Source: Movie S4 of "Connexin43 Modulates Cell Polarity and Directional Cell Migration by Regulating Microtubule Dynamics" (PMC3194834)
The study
The authors use mouse embryonic fibroblasts, NIH3T3 cells and neural crest explants, with Cx43 removed or altered Cx43 constructs expressed, to ask whether and how the gap junction protein Cx43 affects cell polarity, cell migration and the microtubule cytoskeleton.

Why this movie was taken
It belongs to the two-colour live TIRF imaging of Cx43 and microtubules in the same cell. TIRF shows only a thin layer next to the coverslip. It shows part of an NIH3T3 mouse fibroblast transfected with tubulin-GFP (green, microtubules) and full-length wild-type Cx43 fused to DsRed (red; the paper calls the red patches in the cell membrane plaques). NIH3T3 cells also have their own, unlabelled Cx43. Single panel, opening with a text card. Captured at about 2.7 frames per second (about 0.37 s apart), playback 10 fps; the methods say movies were collected over 2 min. No clock is printed. Scale bar 5 µm, on the opening card.

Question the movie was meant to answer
How do microtubules behave over time in relation to Cx43 located in the cell membrane?

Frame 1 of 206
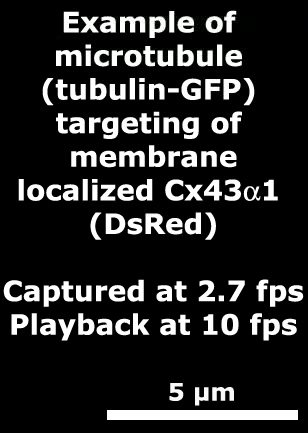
A fibroblast's microtubules are polar tubes of α/β-tubulin whose plus ends probe the cell periphery, growing, pausing, shrinking and regrowing over seconds. Cx43, a four-pass membrane protein, assembles into hexameric hemichannels that travel to the surface in vesicles, partly along microtubules. There they can dock with a neighbouring cell's hemichannels and cluster into gap junction plaques. From other work, Cx43's cytoplasmic tail has a tubulin-binding stretch near the membrane, and plus-end proteins such as EB1, with dynactin, help microtubules reach junctions and deliver Cx43. A plaque could therefore be a cargo destination, a capture site for microtubule tips, or both.

Here tubulin-GFP reports microtubules and Cx43-DsRed reports the tagged connexin, while the cell's own Cx43 stays unseen. The test is whether tips repeatedly reach plaques, stop and stay there, or merely pass by. TIRF adds a caution: a tip that vanishes may have shrunk or lifted away from the coverslip.

No cell is visible yet, so its starting state is unknown. This card's word "targeting" is the authors' interpretation, still to be judged. Its 5 µm bar implies a field of about 8 by 11 µm, a small part of one fibroblast, where individual microtubule ends can be followed.

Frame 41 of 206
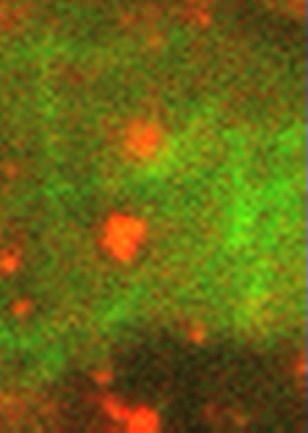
The fibroblast now comes into view with Cx43 already clustered at its coverslip-facing surface, so this is a starting state and shows no dynamics yet. Cx43-DsRed forms three prominent patches. Two, about 1 µm across, lie 2.5 µm apart amid the tubulin, and a third, with a tapering tail, sits beside a tubulin-sparse zone and is partly cut off by the field's edge. The compact, bright patches are probably plaques of many channels. The smaller puncta could be small plaques or vesicles near the membrane, which only their movement could help separate.

Tubulin-GFP is mostly a haze, probably unpolymerised tubulin and out-of-focus polymer, with broad streaks that are likely microtubules or bundles. One tubulin-rich patch abuts the dimmer large cluster, while the brighter plaque has no clear tubulin beside it. A single contact could be chance; capture would require tips to return or linger there. The sparse zone may be a cell margin or membrane lifted from the glass.

In a single frame microtubule ends are hard to separate from the haze, so growth will have to be judged over several frames.

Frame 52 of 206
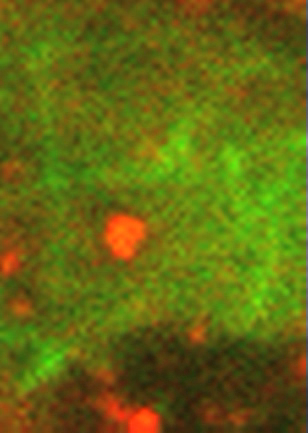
One Cx43 cluster leaves the coverslip layer within about four seconds while the other stays put, so the two are probably different kinds of structure. The dimmer cluster, beside the tubulin-rich patch, shifts about 0.4 µm toward that tubulin, shrinks and almost disappears, with most of the loss in the last two seconds. Bleaching is unlikely to act so fast at one site only, although the steady plaque is a poor control because its signal is saturated. In other work, plaques turn over much more slowly, so I now doubt that the dimmer cluster was a plaque. A large vesicle or internalised junction moving deeper is more likely, perhaps along a microtubule, although local membrane lifting is possible.

The adjacent tubulin patch remains, so it did not lift away with the Cx43. Near the sparse zone a tubulin streak sharpens, consistent with a microtubule growing or settling into the TIRF layer. The stable plaque sits in a tubulin-poor rim: tubulin within about half a micrometre of its edge is roughly a fifth dimmer than farther out. The membrane there may be held away from the microtubule layer, so capture is still unsupported.

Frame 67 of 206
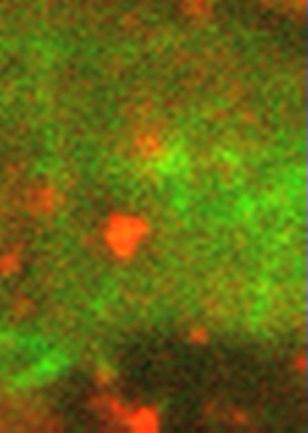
Cx43 returns to the spot beside the tubulin-rich patch, so the earlier loss was probably not a one-way departure. That site stays nearly empty for about four seconds, then regains a smaller, dimmer Cx43 cluster in the last one to two seconds. Either the same vesicle moved back into the TIRF layer, the membrane there rose and settled, or a new vesicle arrived; this weakens my suggestion of internalisation. The tubulin patch persists throughout, so a microtubule-held or microtubule-delivered carrier is plausible but unproven. A second, diffuse Cx43 spot appears and persists on the other side of the stable plaque, probably another carrier nearing the glass.

Two microtubule changes stand out from the haze. A short tubulin streak between the sparse zone and the plaque, already present at the start, flickers and fades, roughly 1 µm short of the plaque; it could have shrunk or lifted away. From the tubulin-rich patch a thin tubulin extension lengthens by just under a micrometre in the last four seconds, a pace that suits plus-end growth, on a course that will pass to one side of the plaque. The plaque changes outline only slightly, and stable capture remains unseen.

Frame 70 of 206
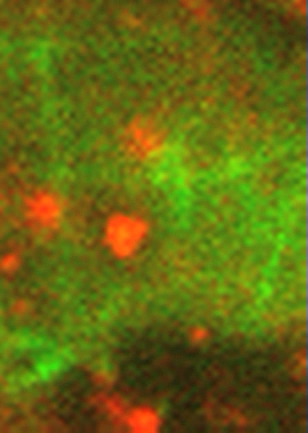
A Cx43 carrier is probably approaching the basal membrane. In about one second, the diffuse Cx43 spot on the far side of the plaque brightens step by step into a compact cluster and drifts about 0.3 µm toward the sparse zone. The TIRF field falls off steeply with depth, so a descent of perhaps a hundred nanometres could explain this without new Cx43 being added. Fusion would be expected to let the signal spread through the membrane, and no such spread is visible. Averaged over a second or two, tubulin-GFP shows a long, faint microtubule or bundle running past this spot, about 0.4 µm from its centre and roughly parallel to the drift. Motor transport is therefore possible, though cortical or membrane movement could do the same.

The cluster that returned beside the tubulin-rich patch broadens but stays dim, its centre edging slightly away from the tubulin, which suggests it is at most loosely held there. The plaque stays put. Tubulin extending from the patch still passes about a micrometre from it, so still no capture.

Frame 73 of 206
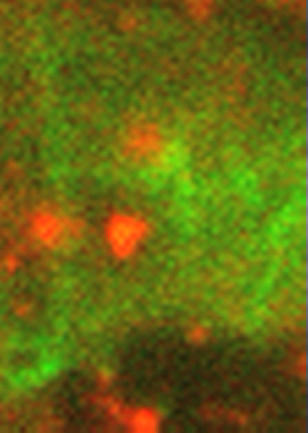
The Cx43 carrier on the far side of the plaque now travels along the basal surface as well as nearing it. It moves about half a micrometre toward the sparse zone in 1.1 seconds, mostly in the last two-thirds. That speed fits motor transport, and the path runs parallel to the long, faint microtubule that overlaps the carrier's edge, its axis about 0.4 µm from the carrier's centre. This strengthens the motor guess over simple descent, but an offset of that size does not prove attachment, and cortical movement could still carry it.

The carrier is brightest midway, then dims slightly as a faint Cx43 extension persists on its plaque-facing side, stopping short of the plaque. It could be a tubule pulled from the carrier, a second small vesicle, or Cx43 spreading after fusion. The one-sided shape argues against simple fusion, and dimming could just mean the carrier is rising from the glass.

The plaque holds its place, as expected for an anchored cluster. Tubulin from the patch still runs wide of it, so this carrier movement is not evidence of microtubule capture.

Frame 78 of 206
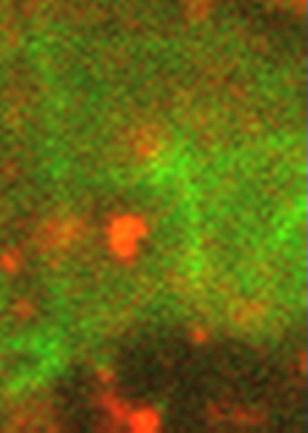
A microtubule is now growing out from the tubulin-rich patch past the plaque. Its leading end moves steadily away from the patch and advances by just under a micrometre in this interval. Counting from the first clear extension a few seconds earlier it averages about 0.3 µm per second, close to the 0.28 µm per second reported for plus ends in the fibroblast interior (PMC4962100). The shaft behind the end stays visible, so plus-end growth explains it better than a whole microtubule settling toward the glass. It passes the plaque about 1.2 µm away and does not turn toward it.

The Cx43 carrier beside the plaque slows, brightens and broadens for about a second, then in the last 0.4 second collapses to a faint, diffuse glow. Fusion with the basal membrane becomes more credible, since spreading Cx43 could leave such a glow. However, no clear expanding front appears, and a carrier rising out of the TIRF layer would also blur and dim. Loss this sudden is not bleaching.

Beside the tubulin-rich patch, the other Cx43 cluster fades again almost in place. The plaque stays put.

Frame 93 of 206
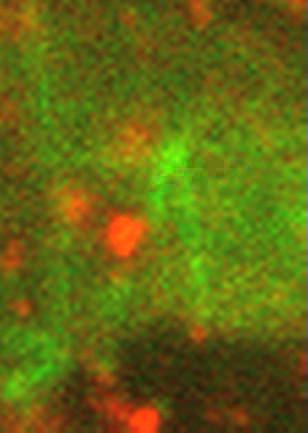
A microtubule end now comes up to the stable Cx43 plaque, the first good candidate for targeting. The side of the tubulin patch facing the plaque sends out a prong that lengthens by about 1 µm in just over three seconds, at roughly 0.3 µm per second. That steady pace suits plus-end growth. The prong's end reaches about 0.2 to 0.3 µm from the plaque's edge, at the resolution limit, and is still there at the end. Contact cannot be excluded, but none is resolved.

The microtubule that bypassed the plaque keeps growing until it reaches the border of the tubulin-sparse zone. There its end lies a few tenths of a micrometre from a small, stationary Cx43 punctum and stays. It may have been guided there or may simply have run out of room.

The Cx43 carrier on the plaque's other side was probably not spent in fusion, so I retract that leaning: its glow re-condenses, lasts about two seconds, and nearly vanishes. A compact cluster then appears about 0.7 µm away. If this is the same carrier, it moved while dipping out of the TIRF layer; a second carrier is also possible. The plaque remains anchored.

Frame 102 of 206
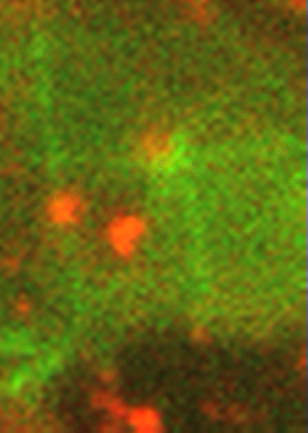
The microtubule end beside the stable Cx43 plaque lingers for about two seconds, then its signal falls by roughly 40 percent. The end remains traceable near the same place for much of that time, about 0.2 to 0.3 µm from the plaque. A pause of this kind is what brief capture would look like, but a microtubule that stalls in the tubulin-poor rim would look the same. The later dimming could mean partial shrinkage, loss of one microtubule from a bundle, or lift from the glass. The bypassing microtubule stays in place up to the sparse zone.

Meanwhile, the mobile Cx43 cluster shifts about half a micrometre toward the tubulin patch and partly overlaps it. This strengthens the idea of a microtubule-associated carrier, though overlap does not prove binding.

The carrier on the plaque's other side first jumps about 0.65 µm in 0.37 second, obliquely away from the plaque. It brightens for about a second while drifting back, then tightens and moves off without joining the plaque, probably staying a discrete body near the membrane. The plaque holds its position but gains a notch that persists, perhaps modest channel rearrangement or membrane tilt.

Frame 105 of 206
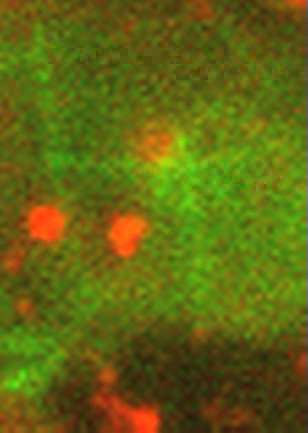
The Cx43 carrier on the plaque's far side makes a short run away from the plaque while settling closer to the glass. It covers about 0.6 µm in 1.1 seconds, more than half of it in the first 0.4 second, then slows as its signal becomes bright, compact and nearly round. The run starts on top of the long, faint microtubule on that side and ends about 0.6 µm off it, so the carrier leaves that filament instead of following it. A motor on another, unseen track or a cortical pull could explain this.

Its roundness and lack of spreading favour an intact body over fusion. At nearly a micrometre across, it looks large for a single secretory vesicle. Annular junctions internalised in other cells measure 0.5 µm or more, against 150 nm or less for secretory vesicles (PMC6337258), so outbound cargo should not be assumed, though blur and saturation exaggerate its width.

This carrier shows no tubulin-poor rim like the plaque's, so that rim is not a glare effect. The plaque stays anchored and keeps its notch. The other Cx43 cluster remains dim beside the tubulin patch. Capture at the plaque is still unproven.

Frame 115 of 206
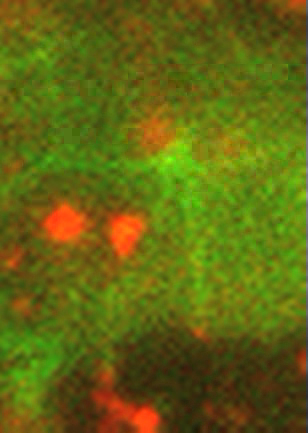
The large Cx43 carrier reverses and heads back toward the plaque, so its pause was not lasting tethering. It covers about half a micrometre in 3.7 seconds, with little progress at first and most of the movement in the last two seconds. This is slower than its outward run. The long microtubule on that side, toward which it returns, fades from the TIRF layer over the same seconds. Back-and-forth movement suits a vesicle or internalised junction pulled by opposing motors, though cortical drag remains possible. It stays bright and discrete, about half a micrometre from the plaque, so no joining is seen.

The plaque stays anchored but its notch fills, leaving a tapered outline. The notch was therefore temporary, consistent with small membrane tilts or shifting channels.

The bypassing microtubule holds its course more than a micrometre from the plaque and still ends near the small, persistent Cx43 punctum at the sparse zone's edge, though contact is not resolved. The prong beside the plaque is fainter than at its peak but stays traceable up to the plaque's level. The Cx43 cluster beside the patch dims and edges away, so its hold there still looks loose.

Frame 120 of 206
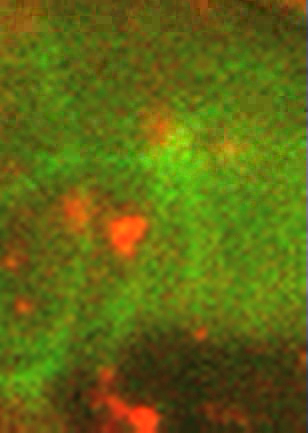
The large Cx43 carrier speeds up and then abruptly dims, again without joining the plaque. It edges along for about a second, then covers roughly 0.4 µm in the last 0.7 second, on a slanting path past the plaque toward the level of the tubulin-rich patch. More than half of its signal above the surroundings is lost in the final 0.37 second, but it stays visible as a dimmer body. Nothing spreads from it and no other Cx43 changes so fast, so a partial lift away from the glass, by a motor or the cortex, is likelier than fusion or bleaching. The slanting path weakens my reading of a return aimed at the plaque.

Tubulin now abuts and slightly overlaps the dim Cx43 cluster beside the patch, so that loose association persists. Along the prong's line faint tubulin now also shows alongside and beyond the plaque, a hint that a microtubule may continue past it and not end there. The bypassing microtubule stays in place, as does the punctum at the sparse zone's edge. The plaque remains anchored with minor outline changes, and no microtubule is seen captured there.

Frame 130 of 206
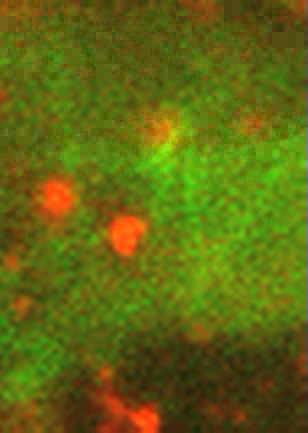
The large Cx43 carrier brightens again within 0.37 second, so its dimming was a brief dip, not fusion. It then jumps about 0.7 µm in 0.37 second, obliquely away from the plaque. This jump runs nearly parallel to a long, faint microtubule that has become visible again on that side, within about 0.3 µm of its axis, which fits motor transport. The carrier holds there for about a second, dims to a minimum while drifting 0.4 µm over the next second or so, and finally shines brightly about 0.4 µm farther along, now well clear of that microtubule. If this is one body, fast steps separated by pauses and changes in depth suit intermittent pulling better than steady cortical flow, though a second carrier is possible.

The Cx43 cluster at the tubulin-rich patch holds its place throughout, and tubulin curves along its side. This makes my "loose hold" less convincing, although overlap still does not prove binding. Beyond the patch, a small Cx43 spot brightens and vanishes, probably another carrier.

The faint tubulin running past the plaque is lost by the end, so the prong again ends near the plaque's level. The sparse-edge punctum dims. The anchored plaque becomes somewhat rounder, still without lasting capture.

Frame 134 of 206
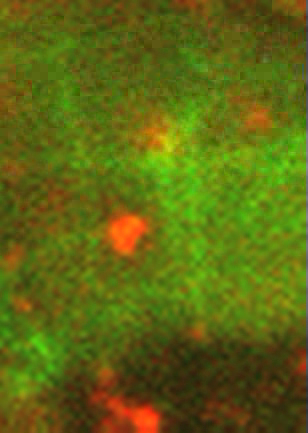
The large Cx43 carrier drops out of the TIRF layer, this time from a standstill. It holds its place for about 1.1 seconds, shrinks slightly, then loses almost all its signal within 0.37 second, leaving only a faint haze. Bleaching cannot act on one body in a single frame while the dimmer Cx43 cluster nearby keeps its signal. Membrane diffusion of connexins measured elsewhere would probably be too slow to disperse such a large cluster in one frame, so lifting away from the glass is likelier than fusion, especially after the earlier partial dips that recovered. The faint microtubule on that side lies more than half a micrometre away, and the force could come from an unseen track or from cortical movement.

The Cx43 cluster at the tubulin patch stays partly overlapped by tubulin, supporting a sustained association, though not proving binding. Beyond the patch, the small Cx43 spot sharpens for about 0.7 second and then blurs, as a carrier bobbing near the membrane would.

The plaque remains anchored with only flickering edges, and no microtubule is seen to reach it.

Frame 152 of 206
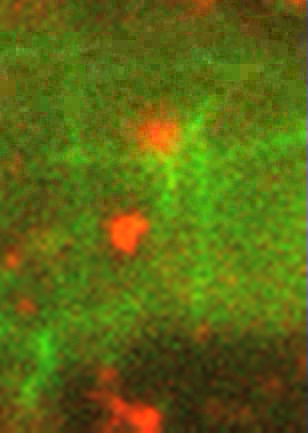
Microtubules now run alongside the anchored Cx43 plaque instead of ending at its level. The prong from the tubulin-rich patch lengthens by roughly a micrometre within one to two seconds, early in this interval, and then remains. It lies about 0.3 to 0.5 µm from the plaque's edge and extends past it. That is faster than the earlier growth of about 0.3 µm per second, so polymer settling toward the glass probably contributes. A microtubule that passes so close could still interact with the plaque, but it does not stop there.

At the tubulin-rich patch the Cx43 cluster stays dim for about 4.5 seconds, then becomes bright and about a micrometre wide over the last two, while holding its place. No carrier is seen arriving, so the same body settling toward the glass is likelier than delivery. Tubulin in the patch and the bypassing microtubule hardly change meanwhile, so the Cx43 moved on its own and a shared focus change is unlikely. Its reappearance near its starting site means I dismissed a plaque on lifting membrane too readily.

The large carrier does not clearly return, leaving its fate open. The plaque itself stays put.

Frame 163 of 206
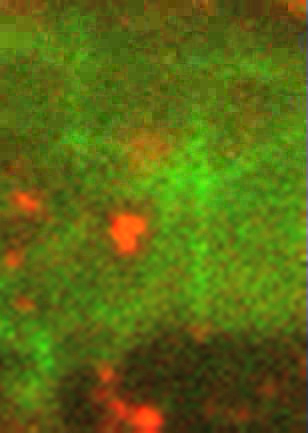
The Cx43 cluster at the tubulin-rich patch retreats from the glass while the microtubules beside it stay, so the two do not move as one unit. The cluster fades progressively over about four seconds to a diffuse remnant, drifting about 0.3 µm toward the plaque, whereas tubulin in the patch is steady. Its earlier fading and recovery argue against bleaching or dispersal, so it probably rose on a membrane or vesicle.

The microtubule or bundle beside the stable plaque persists for most of the interval. It still runs about 0.3 to 0.5 µm from the plaque's edge and a little way past it, then loses some contrast alongside the plaque at the end. A passing microtubule that stays this long keeps targeting possible, but its end is not at the plaque, so this is not end-on capture.

Beyond the plaque's other side, a small Cx43 spot flashes for one or two frames. A faint spot and then a bright elongated one follow nearby, probably a bobbing carrier or several. Whether the large carrier has returned is unclear.

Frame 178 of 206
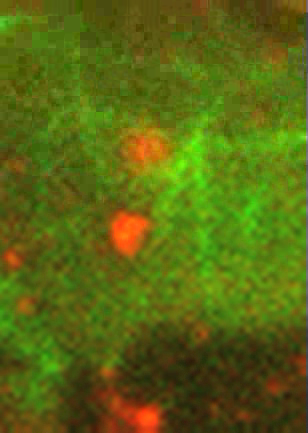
The microtubule or bundle beside the anchored Cx43 plaque holds its corridor, passing about 0.3 to 0.5 µm from the plaque's edge without stopping. Near the patch and at the plaque's flank it remains traceable when a few frames are averaged. Fainter tubulin continues beyond the plaque along the same line toward the corner of the sparse zone. This is no closer than the first approach, and the persistence of the path suits one long microtubule seen with varying clarity better than repeated probing by a tip.

On the patch's other side, a probable microtubule appears as a curved streak, and its upper part then lies straighter over the next few seconds. Such sideways bending suggests motor or cortical forces rather than plus-end growth alone, though a second filament could contribute.

The Cx43 cluster beside the patch regains signal in place, with a brief dip partway, reinforcing the view that it moves vertically rather than disperses. Across the plaque, the elongated Cx43 spot vanishes and a compact one flashes nearby, as carriers dipping near the membrane would.

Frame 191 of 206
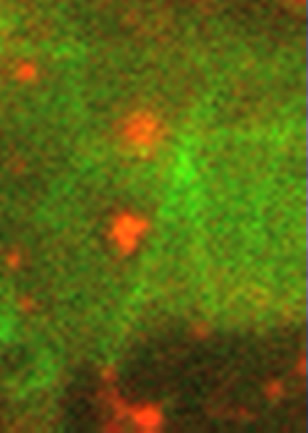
A single long microtubule or bundle now shows along its length, from the tubulin-rich patch, past the anchored Cx43 plaque, to the corner of the sparse zone. Its part beyond the plaque, faint before, becomes distinct over roughly two seconds near the middle of the interval, adding more than 2 µm of visible length. That is several times faster than plus-end growth, so an existing microtubule settling into the TIRF layer is likelier. It passes about 0.3 to 0.5 µm from the plaque and appears to end within about half a micrometre of a small Cx43 punctum at the sparse zone's corner. The plaque is therefore passed, with no microtubule visibly docked on it.

The Cx43 cluster beside the patch drifts about half a micrometre farther from the plaque over the interval, ending more separated from tubulin. It fades within about a second on the way and recovers at the end, so my description of it as moving only vertically was too narrow. A distant Cx43 spot also appears in the last two frames, probably another carrier. The plaque stays put.

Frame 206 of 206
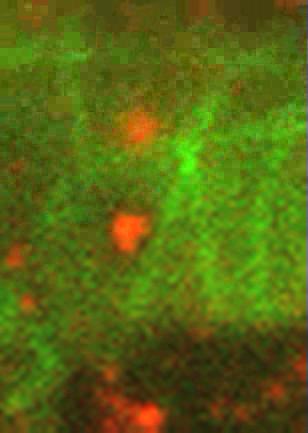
The long microtubule or bundle stays beside the anchored Cx43 plaque to the end, about 0.4 to 0.6 µm from its edge, still without visible docking. Its stretch alongside the plaque is steady. The stretch nearer the sparse zone disappears for one to two seconds early on and returns on a slightly shifted path, as a flexing filament that moves in and out of the TIRF layer would. Loss and return of that stretch alone fit neither capture nor release at the plaque.

The Cx43 cluster beside the patch holds its new place before dimming, probably by rising from the glass. The plaque now looks smaller than at the start, but stationary puncta and the patch beside the sparse zone have dimmed too, so slow bleaching over the minute is likelier than loss of channels.

Over about a minute, the plaque stayed put. A microtubule grew up to it and lingered for a few seconds, and later a microtubule ran past its flank. This is compatible with targeting. Lasting end-on capture and delivery of Cx43 into the plaque were never shown; testing them would need plus-end markers and comparison with plaque-free membrane.

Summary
Microtubules can carry Cx43 and, from other work, bind a juxtamembrane stretch of its tail (PMC4900556). Times count from the first view of the fibroblast (frame 41) at 0.37 s per frame; faint microtubules were judged over several frames.

One Cx43 cluster, probably a plaque, stayed within 0.2 µm of its starting place for about 61 s, in a tubulin-poor rim. It looked smaller late on, as did other stationary Cx43, so slow bleaching is likely. From a nearby tubulin-rich patch, one microtubule grew about 3 µm between 7 and 17 s, at 0.3 µm per second, past the plaque to the border of a tubulin-sparse zone, and stayed. A second end grew about 1 µm toward the plaque at a similar rate, arrived at 17–19 s, lingered until about 22 s and dimmed. From about 37 s tubulin ran along the plaque's flank, and from about 53 s a continuous line reached the sparse zone.

A second Cx43 cluster, beside the tubulin patch, faded by 4 s, returned by 10 s, was bright at 41 s and faded by 45 s. It recovered and faded again, lying farther from the tubulin by 55 s. A large mobile Cx43 body ran, reversed and dimmed briefly at 29 and 32 s. It vanished at 34 s without visibly joining the plaque.

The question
The movie answers partly. One growing microtubule end reached about 0.2–0.3 µm from the anchored plaque and stayed there for three to four seconds (frames 88–98), the best candidate for targeting. A microtubule or bundle then lay about 0.3–0.6 µm from the plaque's flank (frames 142–206), passing it instead of ending there. The bypassing microtubule ended a few tenths of a micrometre from a small Cx43 punctum at the sparse zone's border, but that border may simply have stopped it. Tubulin also overlapped the second Cx43 cluster, which rose and fell independently of it.

This fits the card's word "targeting" in the sense of approach. No end was resolved docking and remaining at the plaque, and none visibly delivered Cx43 there. Only one plaque was followed and approaches to plaque-free membrane were not compared, so preference and capture remain unproven.

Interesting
1. The large Cx43 body moved in steps of up to 0.7 µm. Some ran parallel to a faint microtubule within about 0.4 µm, and others crossed or left it. Its apparent size fits an internalised junction (0.5 µm or more, PMC6337258), though saturation exaggerates it. Movement is clear; identity and motor are uncertain. Endocytic markers and a membrane dye, then dynein inhibition or microtubule depolymerisation, would test this.

2. The stable plaque sits in a tubulin-poor rim that the mobile body, equally bright, lacks. The membrane may be held away from the microtubule layer there, which could by itself stall or deflect microtubules. I am fairly sure of the rim and unsure of the cause. A membrane dye with simultaneous TIRF and widefield imaging would separate lifting from exclusion.

3. The Cx43 cluster beside the tubulin patch faded and returned while neighbouring tubulin hardly changed. It may be moving vertically on membrane or a vesicle, held only loosely to microtubules. I am confident of the fading and unsure of the cause. Depth-resolved imaging with brief microtubule depolymerisation would test whether microtubules hold it.

